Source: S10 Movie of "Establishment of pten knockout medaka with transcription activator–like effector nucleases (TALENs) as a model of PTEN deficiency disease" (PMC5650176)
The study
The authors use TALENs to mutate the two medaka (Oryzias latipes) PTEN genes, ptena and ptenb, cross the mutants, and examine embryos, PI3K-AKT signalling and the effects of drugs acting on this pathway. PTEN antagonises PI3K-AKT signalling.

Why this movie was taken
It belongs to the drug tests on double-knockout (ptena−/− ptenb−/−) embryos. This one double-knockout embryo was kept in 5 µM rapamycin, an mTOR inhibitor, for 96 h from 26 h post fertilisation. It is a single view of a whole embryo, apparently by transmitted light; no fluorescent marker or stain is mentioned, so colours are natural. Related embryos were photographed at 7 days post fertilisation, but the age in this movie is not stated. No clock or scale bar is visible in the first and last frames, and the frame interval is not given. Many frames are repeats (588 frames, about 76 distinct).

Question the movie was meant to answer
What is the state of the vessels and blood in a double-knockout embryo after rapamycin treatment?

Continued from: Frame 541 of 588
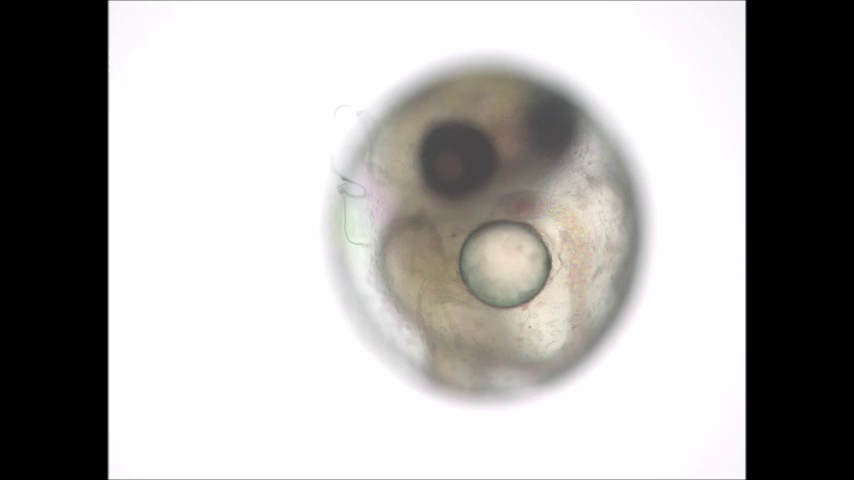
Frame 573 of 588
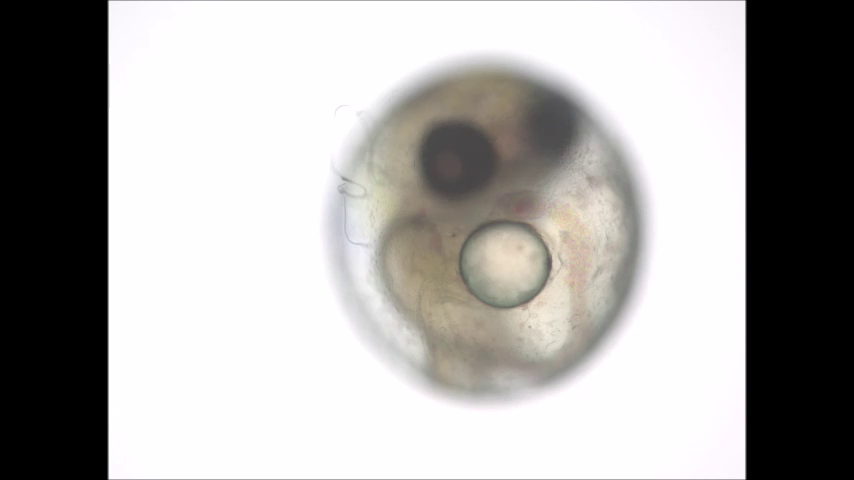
The heart's blood spot softens a little and turns from red toward purplish, while the chamber outline stays the same. The spot went through this change at the same point of the previous apparent cycle, so it is probably the slowly drifting view of a regular beat, and the hue does not report loss of oxygen.

Two neighbouring areas in the clear space beside the trunk drift in opposite directions. Something translucent swinging between two positions would do this, perhaps a pectoral fin out of focus, but no outline confirms it.

The yolk vein keeps its course, width and changing grain, with no new pooling. In the paper's film of an untreated double mutant (S3 Movie), dark blood lies in fixed pools on the yolk without such grain, although its heart also shifts rhythmically. Moving blood in a yolk vein is therefore the feature that separates this rapamycin-treated embryo, but one embryo of each kind cannot prove a rescue.

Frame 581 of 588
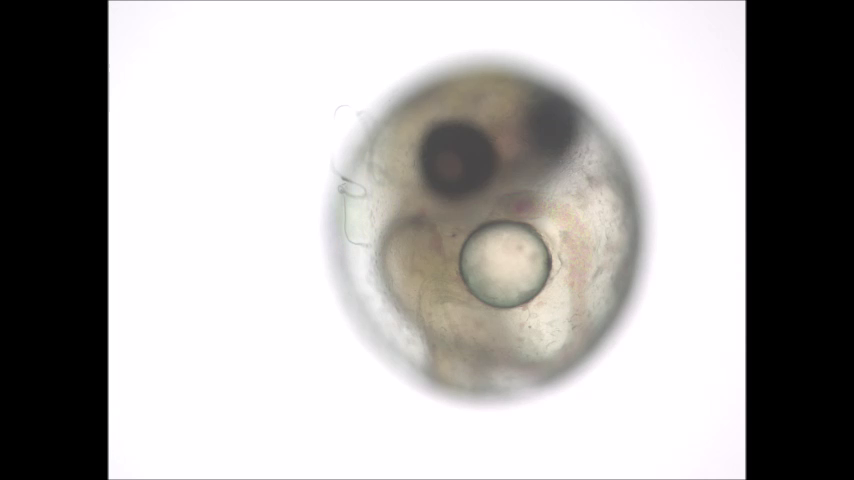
The embryo shows no new circulatory step as the movie nears its end. The blood spot remains in the same part of the heart chamber and softens slightly, as it did at this point of the previous apparent cycle, so the heart is probably still beating nearly in step with the pictures. The chamber outline keeps its size, and a contraction of the wall has not been seen directly.

The yolk vein keeps its course and width, and its mixed-hue grain is still renewed, so red cells probably continue to move through it, with neither draining nor fresh leakage. The clear space beside the trunk changes tint again without the heart following.

This rapamycin-treated mutant thus appears to have a formed yolk vein carrying moving blood to a beating heart, although the direction and rate of flow cannot be measured and one embryo cannot show how reliably quieting mTORC1 helps.

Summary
In a medaka embryo, red cells circulate from the heart through the body and return in wide yolk veins to the heart's inflow. Without PTEN, PI3K-AKT signalling should be overactive; rapamycin quiets mainly its mTORC1 branch. This treated double mutant has pigmented eyes and a thick body axis. A wide haemoglobin-tinted vein, probably a duct of Cuvier, curves over the yolk past the oil droplet to the heart. From about frame 15 its heart-side stretch is filled with a grain of mixed hues renewed from picture to picture, while the yolk beside it keeps a fixed texture. The colour exposures within a picture are apparently taken one after another, so this grain is best explained by moving red cells. In the heart, blood fades from the chamber around frames 127–151, gathers at the inflow by frame 201 and lies inside by frame 241. The sequence repeats at frames 435, 481 and 509, a cycle of about 270–280 frames. The colour exposures show it about a third of a cycle apart, so each picture probably spans close to one beat and the slow cycle is a stroboscopic view. The real frame interval is unknown, so no rate can be given; in other work, medaka hearts beat about 116 times a minute at stage 34 [PMC3936829] and about 175 near hatching [PMC7005164].

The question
After rapamycin, this double-knockout embryo has at least one wide yolk vein that probably carries moving blood to a probably beating heart. The evidence is the changing grain in the vein from frame 15 onward and the repeated passage of blood tint between inflow and chamber (frames 151–241 and 435–509). The vein does not widen, drain or gain pooling. In the paper's untreated double mutant (S3 Movie), the heart also shifts rhythmically but dark blood lies in fixed pools on the yolk without this grain; the wild type (S1 Movie) has the grain. The beat alone is therefore not the difference, whereas a blood-carrying vein may be. That suggests benefit, but with one embryo of each kind it cannot establish rescue. Net direction and speed of flow, wall contraction and the finer vessels of head and trunk are not resolved.

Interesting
1. The heart beats nearly in step with the pictures, so its cycle looks slow and its wall looks still. I am fairly confident of the rhythm, because it repeats and differs in a constant order between colour exposures, but less so of the direction, which strobing can reverse. High-speed single-channel imaging with a cardiac muscle reporter would give rate, wall motion and any backflow.

2. Moving grain is clear along only one yolk vein, and its stretch farther from the heart shows little. The mutant's yolk vessels may be unevenly formed or perfused, but viewing angle and focus could hide others. Confidence is low. An endothelial reporter with injected fluorescent dextran, imaged from several sides in wild type and in treated and untreated mutants, would distinguish missing from unperfused vessels.

3. The head and trunk show no twitch, yet the clear space beside the trunk flickers between hues in abrupt steps that do not follow the heart. A pectoral fin beating out of focus would do this, and would mean that nerve and muscle already work, but refraction by another moving part is possible. Confidence is low; refocusing on the fin bud and longer filming would decide.

